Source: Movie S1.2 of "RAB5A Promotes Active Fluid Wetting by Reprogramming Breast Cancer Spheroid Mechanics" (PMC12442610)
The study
The authors place spheroids of human MCF10.DCIS.com breast carcinoma cells on matrix-coated surfaces (a "wetting" assay) and test what raised levels of the endosomal protein RAB5A do to cell movement, adhesion and mechanics. RAB5A expression is induced with doxycycline; control cells carry an empty vector (EV).

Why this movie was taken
It is part of the basic description of how cell nuclei move in the two conditions on fibronectin-coated glass. Left panel: EV spheroid. Right panel: RAB5A-expressing spheroid. Cyan shows fluorescent nuclei (cell lines carry H2B-GFP or H2B-mCherry; which one is used here is not stated), imaged from below at the plane touching the substrate. The movie displays nuclei trajectories: the related figure uses maximum projections over time, so earlier nuclear positions appear to stay visible as trails, and a lit track does not mean a nucleus is still there. The printed clock runs from 10 to 1200 min over 120 frames, about 10 min apart. Scale bar 100 µm.

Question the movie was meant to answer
How do nuclei move over time, in what directions and how far, and does this differ between EV and RAB5A-expressing spheroids?

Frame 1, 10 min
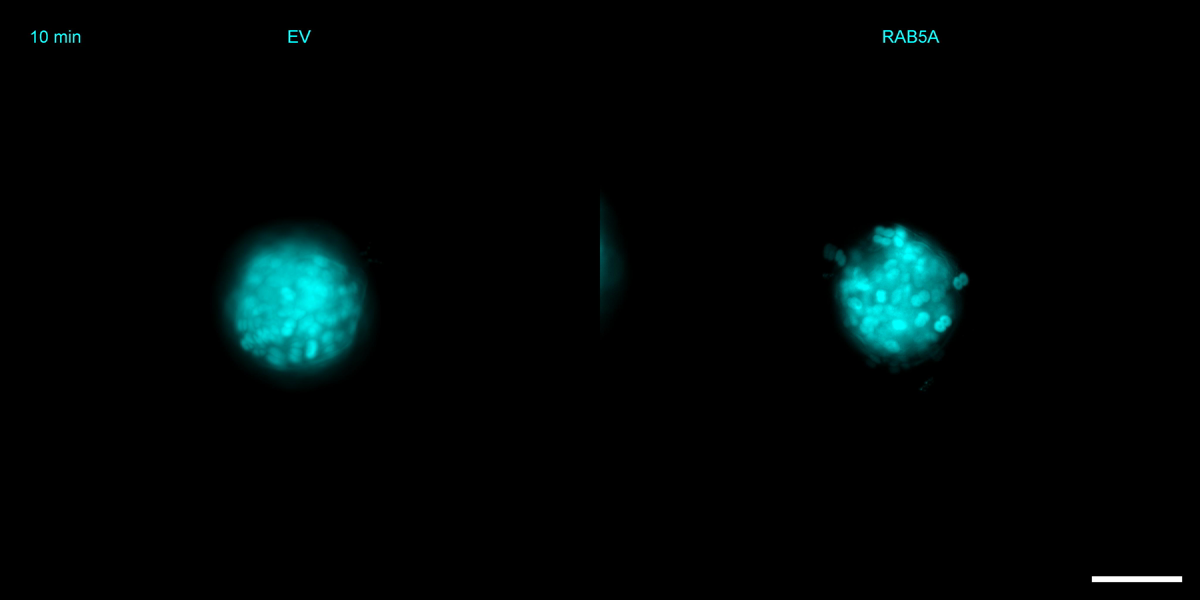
Each spheroid is a ball of human breast carcinoma cells held together by cadherin junctions and cortical tension, now resting on fibronectin-coated glass. Integrins in the lowest cells can bind the fibronectin and link it to actin, so the cells can pull themselves outward. Whether the ball stays round or spreads ("wets" the surface) depends on the balance between this traction and the cohesion and tension holding it together. RAB5A drives fusion and maturation of early endosomes, and so influences how integrins, cadherins and growth factor receptors are internalised and recycled. In other epithelial monolayers, raising RAB5A has set jammed cells into collective motion. The experiment asks whether it changes how far, and in which directions, cells move here. Histone-labelled nuclei report cell position but not protrusions or junctions.

At 10 min both aggregates are still compact and roughly round, about 140 to 160 µm across, with nuclei tightly packed and almost none on the surrounding glass. The EV margin is smooth. The RAB5A spheroid already has a few nuclei at or just beyond its edge; these could be early emigrants or loosely attached cells from seeding, and one frame cannot distinguish them. Because trails accumulate later, this is the cleanest view of the starting positions.

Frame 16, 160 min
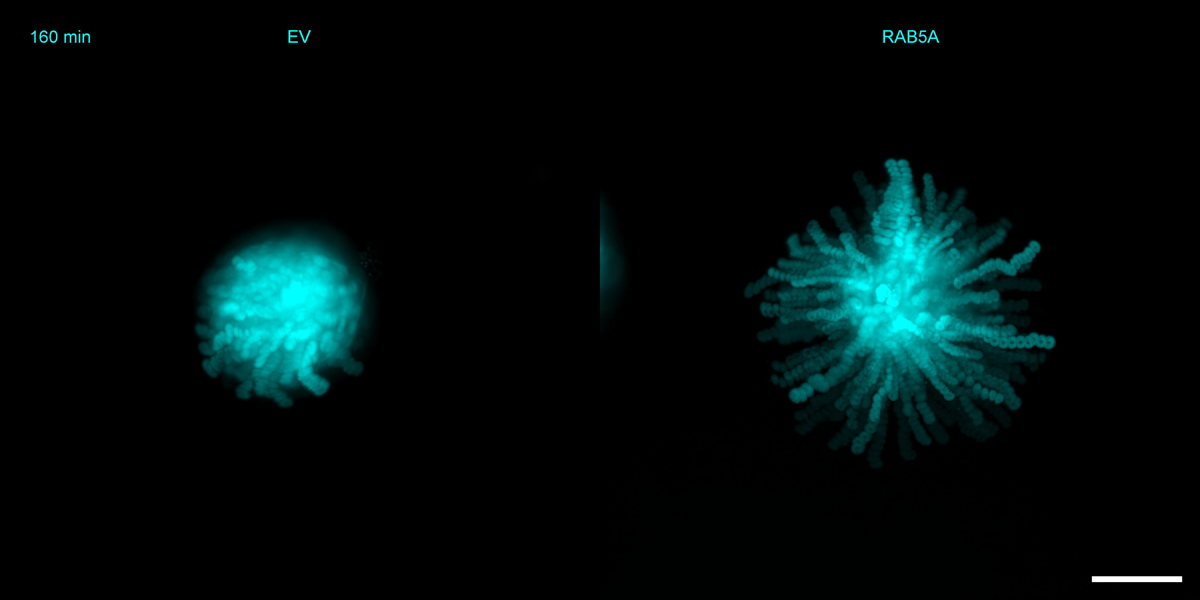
The RAB5A spheroid is wetting the fibronectin quickly and in all directions, while the EV spheroid has only begun to spread. RAB5A nuclei leave near-straight radial tracks, and their front advances fairly steadily, widening the occupied area from about 140 to 340 µm, or roughly 0.6 to 0.7 µm/min at the edge. Such persistence fits cells pulling toward free matrix with crowded neighbours behind them. Adjacent tracks run almost parallel and rarely cross, suggesting a coordinated outward flow, though nuclei alone cannot show intact junctions. Some tracks begin well inside the original outline, so cells behind the edge move too.

EV nuclei travel only about 30 to 40 µm, mostly along one flank, probably because cohesion and tension still outweigh traction there. RAB5A may tip that balance through faster integrin recycling and protrusion, or weaker cortical tension. The nuclei first seen at the RAB5A margin kept moving outward, favouring early emigrants over loose cells. Retained trails hide whether the core is emptying.

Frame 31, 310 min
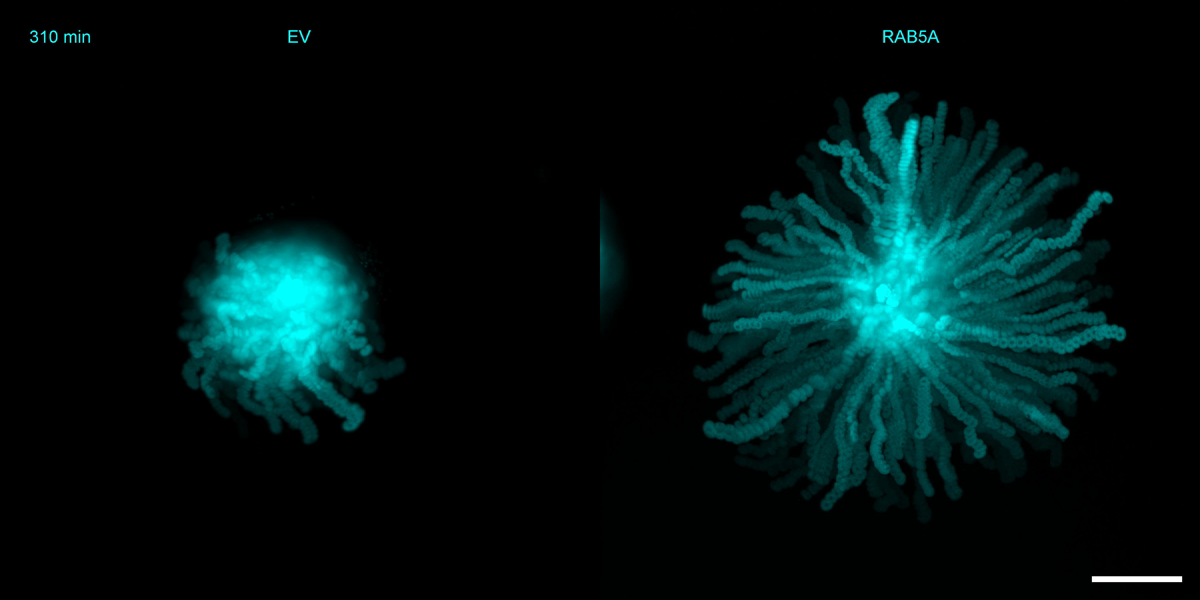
The RAB5A spheroid keeps wetting the fibronectin as a coherent radial outflow. Its outermost nuclei advance a little more slowly: the occupied width grows from about 340 to 480 µm, so the edge moves at roughly 0.5 µm/min, down from 0.6 to 0.7, with no pause. Covered area more than doubles, and more area is added than in the previous interval, so the supply of cells is not yet running out along the lengthening perimeter. In the companion brightfield movie, which appears to show these same spheroids, the dark RAB5A mound fades into a thin disc by about 300 min, so the sheet is probably fed by cells draining out of the mound and by cells flattening. More tracks fill the spaces behind the leaders, and no nucleus runs far ahead, as expected if neighbours remain mechanically coupled. Some outer tracks now bend sideways; in brightfield, many margin cells lie stretched along the edge, so some may be moving within that border band.

The EV cells have begun to emigrate in earnest, though still mainly along one flank. That edge advances another 40 µm or so, near half the RAB5A speed, along curved, less aligned tracks. The opposite side stays rounded and largely out of focus, suggesting that part of the ball still sits above the glass. Control cells therefore can spread, but more slowly and unevenly.

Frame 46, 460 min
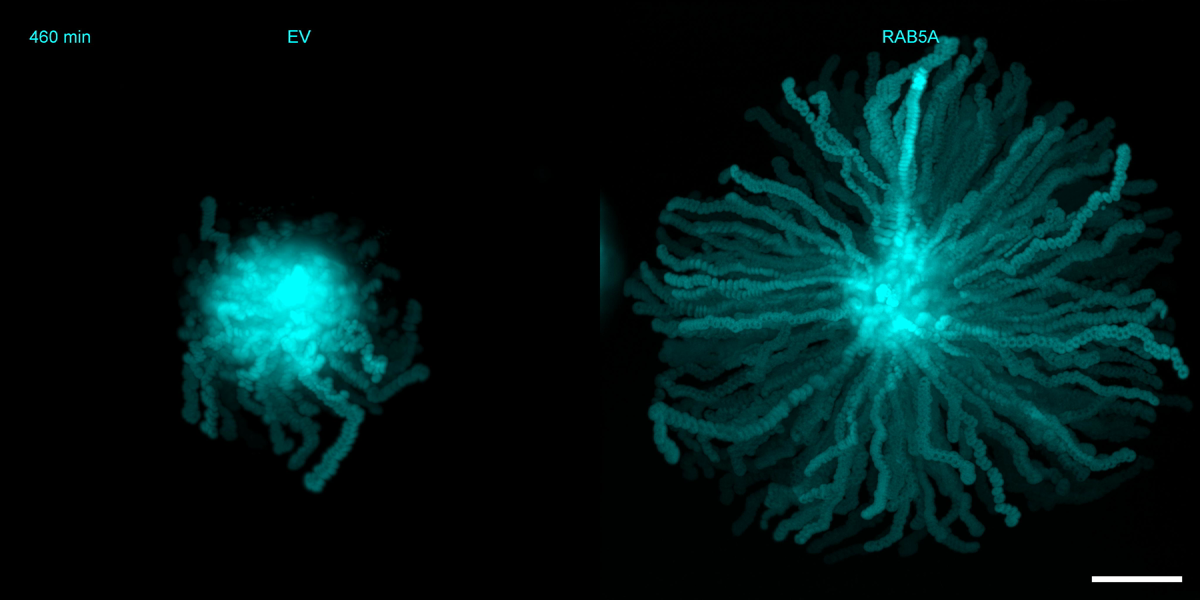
The RAB5A cells keep spreading radially on the fibronectin, with the outermost nuclei slightly slower again. The occupied width grows from about 480 to 600 µm, so the edge advances at roughly 0.4 µm/min, still adding over half to its covered area. Some leading cells now turn along the margin, and one hooks back, so part of their movement no longer carries the front outward. In the companion brightfield movie, which appears to show these same spheroids, the mound has become a thin, continuous disc whose border cells are stretched along the edge. Leaders may therefore be travelling within a tension-bearing rim rather than losing contact with the crowd, although fewer cells pushing from behind could also weaken their outward guidance. One very bright nucleus near the front brightens further and becomes bar-shaped around 430 min, suggesting chromatin condensing for mitosis. It dims again by 460 min, though separated daughters are not clear.

EV cells now emigrate from more of the perimeter, including the side that had stayed rounded, but sparsely. The longest EV track adds about 80 µm, comparable to fast RAB5A edge cells, although it bends sharply. Control cells are thus not inherently unable to move this fast; RAB5A appears to differ more in how many cells are released and how well their directions align.

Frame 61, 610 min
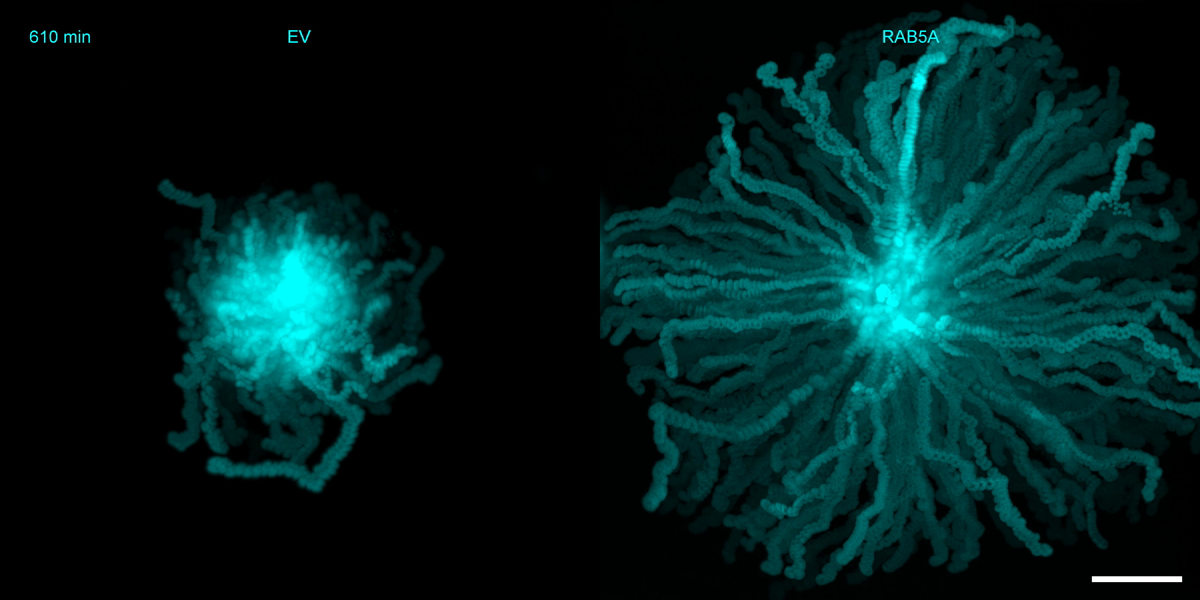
The RAB5A cells keep flowing outward, but the monolayer-like sheet now expands unevenly. Where its margin can still be followed, the front mostly gains about 20 to 45 µm, or 0.15 to 0.3 µm/min, and 60 µm in places. Cells reach the limit of the imaged field on one flank by about 510 min and on the opposite flank by 610 min, so the full area can no longer be measured. A cell at the top turns and runs tens of micrometres along the margin, so slower expansion partly reflects lost radial alignment, not lost motility. From the suspected mitotic nucleus a dimmer but still bright track continues outward for some 20 to 25 µm and then bends along the margin by about 550 min. That cell therefore survived, and its chromatin decondensed. Division remains likely but unproven, because only one daughter-like track can be followed.

EV cells move with little coordinated outward gain. The longest-travelled cell covers about 110 µm, reaching roughly 1 µm/min before slowing, yet follows the aggregate's outline with almost no outward gain. Others bend sideways. The edge typically advances only about 15 µm, although one flank and one far-side cell gain nearly 60 µm and covered area grows by about a third. In the companion brightfield movie, which appears to show these same spheroids, these cells belong to a thin skirt of spread cells around the mound, so they may follow its border. Weak directional guidance or adhesion to the compact core could also hold them close.

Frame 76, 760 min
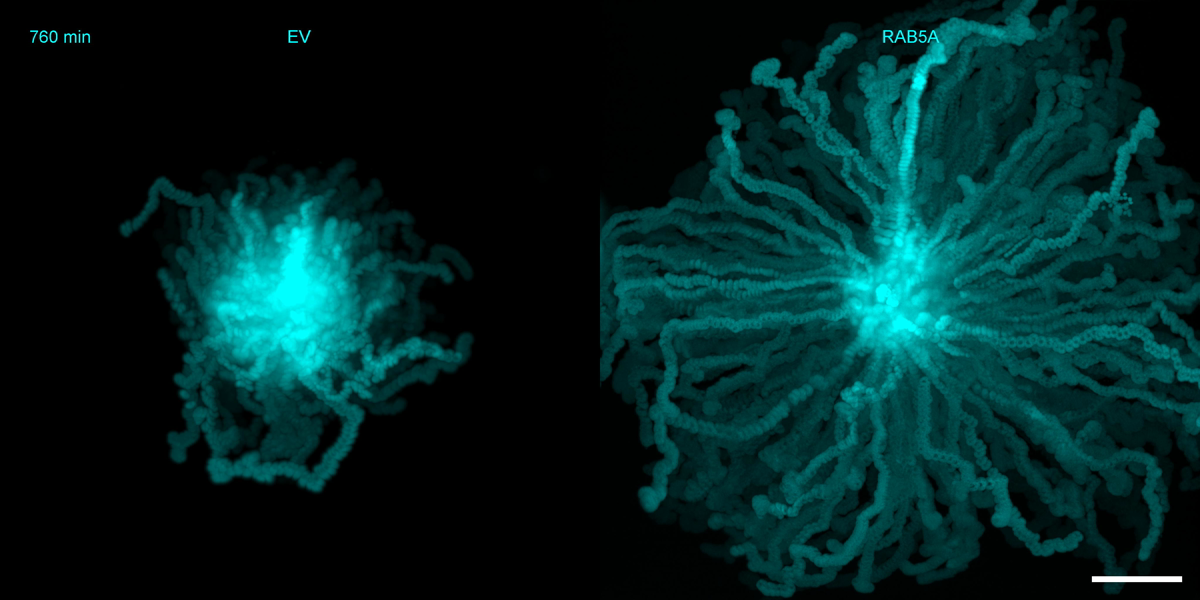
The RAB5A sheet now advances in some directions and stalls in others. Toward two opposite-lying corners with free matrix, cells still move outward by about 45 to 70 µm, or 0.3 to 0.5 µm/min, including one that covers roughly 60 µm along a curve toward the lower right. Toward the upper left and lower left the margin gains under 10 µm, and several bright leaders barely move. Along the lower edge nuclei gain about 15 µm and then reach the limit of the field, and cells also leave at the upper margin, so the total spreading is underestimated. Lack of space cannot explain the stalled sectors. Fewer cells pushing from a core that has already flattened, turning along the margin, or tension in the border band could all contribute. Nuclei cannot choose between them.

EV cells keep emigrating from more of the perimeter. One flank gains about 30 µm, and short tracks lengthen along the top. The earlier longest-travelled cell stalls, while another lone cell resumes after a slow start, curving around the aggregate for some 60 µm. Such stop-and-turn movement supports weak directional guidance rather than simple immobility, though adhesion to the core may still restrain many cells.

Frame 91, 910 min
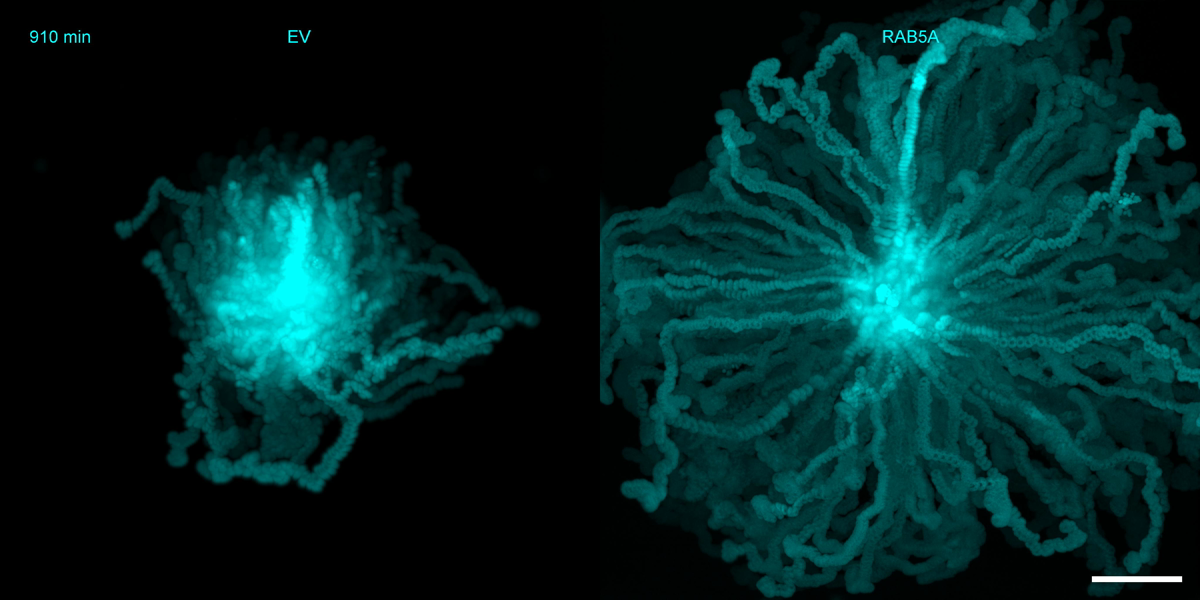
The EV spheroid now sends out its most directed group of emigrants so far. Along one flank, two leading cells steer toward each other, and their tracks meet at about 860 min. A single nuclear track then continues straight outward, accelerating from roughly 0.35 to 0.7 µm/min and extending that edge by about 70 µm in all. Nearby cells advance on near-parallel paths. Earlier EV loners curved around the core, so this supports the idea that neighbours help set direction, perhaps through contact repulsion or adhesion, which nuclei cannot distinguish. Cells at the top also gain about 25 µm, while the far-side loner and the circling cell stay nearly still.

The RAB5A sheet can no longer be compared by its edge, because much of its perimeter now lies at or beyond the imaged field. Within view its cells mostly redistribute. One near the upper margin turns inward and loops, and another bends sideways for about 35 µm. The inward turn fits a real change of the border: in the companion brightfield movie, which appears to show these same spheroids, the upper-left margin loosens during this period, opens concave gaps and draws back by tens of micrometres while nearby cells pack together. Retained nuclear trails would hide such a retreat, so a still outline here does not mean a still sheet.

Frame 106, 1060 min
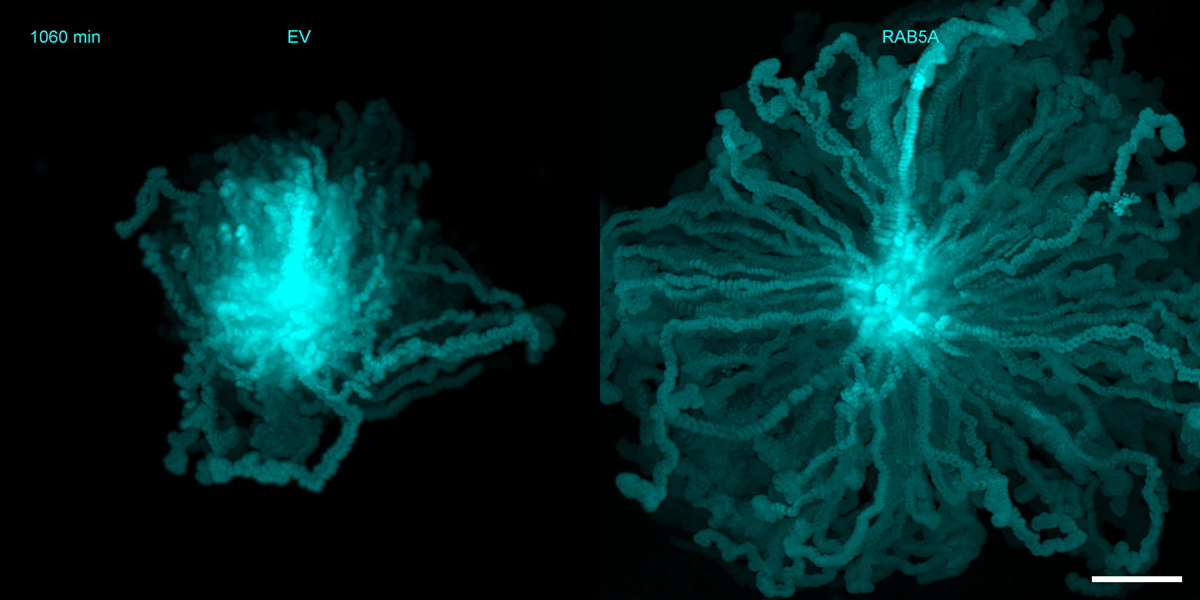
The EV spheroid keeps releasing cells, but its most directed group loses direction. The leader gains only about 25 to 30 µm before turning sideways by about 960 min. A brighter follower travels outward for roughly 40 µm and, after about 1030 min, turns the same way in nearly the same place. Contact with neighbours, the leader's passage or local matrix could explain the shared turn, so earlier straightness probably depended on local context. At the top, several dim nuclei advance steadily along near-parallel paths, moving that edge about 40 µm (0.3 µm/min), while one cell beside them curls back. Spreading is therefore still recruiting new cells as early loners stay nearly still.

The RAB5A sheet shows little new movement in view, but this cannot be read as arrest. Much of its perimeter is at or beyond the field limit, and maximum projection hides both nuclei crossing equally bright trails and any part of the margin that draws back. One punctate cluster within the sheet, already present as dim specks hours earlier, continues to brighten and enlarge while staying in place, suggesting a fragmented, dying nucleus, though this signal alone cannot prove death.

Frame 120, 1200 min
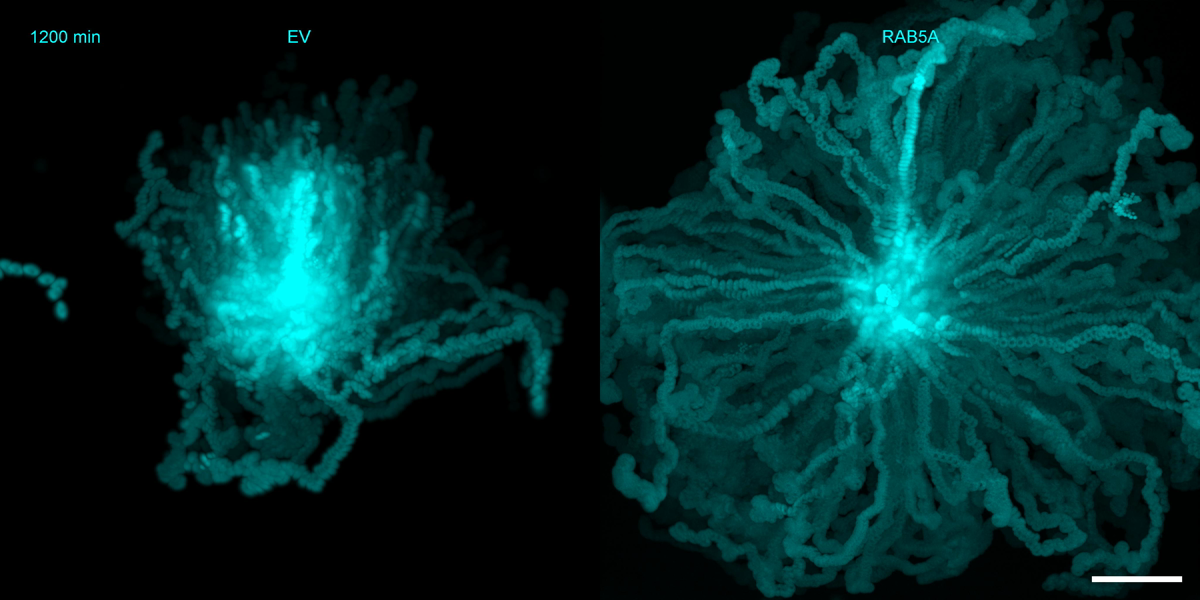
The EV spheroid is still recruiting cells at 1200 min and now resembles a slow, partial version of the RAB5A outflow. Along its top, nuclei advance about 25 to 50 µm on near-parallel outward paths, and short, dim tracks begin filling the upper flank. The follower, after its sideways turn, continues another 60 µm or so at roughly 0.45 µm/min, so it lost outward direction, not motility. Near the lower margin one cell appears to divide: a bright chromatin plate forms at about 1170 min, and by 1190 min two smaller masses lie on either side of it, as expected for chromosomes separating in anaphase. A second plate appears nearby. In the companion brightfield movie, which appears to show these same spheroids, this lower group has become a small island separate from the core, with rounded cells in it.

A lone cell enters the EV field at about 1120 to 1130 min, heads toward the spheroid at roughly 1.5 µm/min, then turns sharply aside without touching any tracked nucleus. If it is an EV cell of unknown origin, control cells can outrun the early RAB5A front.

The RAB5A outline gains little in view, and one lower-left cell turns back inward, but much of the perimeter is outside the field and retained trails would hide retreat. Overall, RAB5A's visible effect is early, widespread, radially aligned release; what drives it, whether adhesion, tension or traction, cannot be read from nuclei.

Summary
Each carcinoma spheroid is held together by cell-cell adhesion and cortical tension, while integrins in its lowest cells can pull on fibronectin. Wetting should begin once traction overcomes that cohesion. At 10 min both aggregates are compact, about 140 to 160 µm across. RAB5A cells then flow outward on all sides along near-straight, parallel tracks, widening the aggregate to about 340 µm by 160 min and 480 µm by 310 min. The outermost nuclei slow only modestly, from 0.6 to 0.7 µm/min to about 0.4 by 460 min, while the area added keeps growing. The companion brightfield movie, which appears to show these same spheroids, shows why: the mound drains into a thin, continuous disc by about 300 to 460 min. By 610 min cells reach the field limit on both flanks. Some sectors still advance until 760 min while others stall. Afterwards the perimeter is mostly out of view, and in brightfield one part of it draws back.

EV cells emigrate later and unevenly. One flank leads by 310 min, cells curve around the core by 610 min, and a directed group advances by 910 min. By 1200 min the top edge sends out many near-parallel tracks, and one cell near the lower margin appears to divide. Probably RAB5A shifts the balance toward traction or lowers the resistance to flow, perhaps through integrin or cadherin trafficking, but nuclei cannot show how.

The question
The movie answers this partly. Nuclei in the RAB5A spheroid move radially in all directions, early and together (10, 310 and 610 min). Their covered area grows about sevenfold by 310 min, against just under twofold in EV, and at least sixteenfold by 610 min, against threefold. The lower RAB5A edge gains roughly 230 µm by 610 min and then meets the limit of the field, so its final distance is unknown. EV nuclei move later, with more turning, and their edge gains by 1200 min are uneven, roughly 80 to 210 µm depending on the side. Some EV cells match RAB5A edge speeds, so timing, numbers and alignment differ more clearly than peak speed. Late RAB5A distances are lower bounds, retained trails hide later movement and any retreat, and only one spheroid per condition is shown.

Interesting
1. RAB5A cells turn along the margin while free matrix remains ahead (460 to 910 min). In brightfield the border cells are stretched along the edge, and the upper-left border later opens and retreats, so a tense rim may guide cells sideways and then fail. Thinning of the sheet could also weaken guidance. The turning and retreat are clear; the cause is uncertain. Label myosin, actin and junctions in a wider field, and cut the rim with a laser.

2. EV cells curve around the core, whereas grouped cells travel straighter, and a follower repeats its leader's turn (610 to 1200 min). In brightfield the curving cells lie in a thin skirt, and part of it later separates as an island, so contact with the skirt may steer them. Deposited matrix or substrate variation could also explain it. Confidence is low because few cells are involved. Label membranes and fibronectin, and block E-cadherin.

3. EV's late parallel outflow resembles early RAB5A behaviour, and in brightfield the EV mound also begins to flatten late. RAB5A may bring forward the onset of wetting rather than create a new mode of movement. Confidence is moderate for the resemblance and low for the explanation, since initial contact may differ. Image contact area from the side, align many spheroids by onset, and switch on RAB5A after seeding.

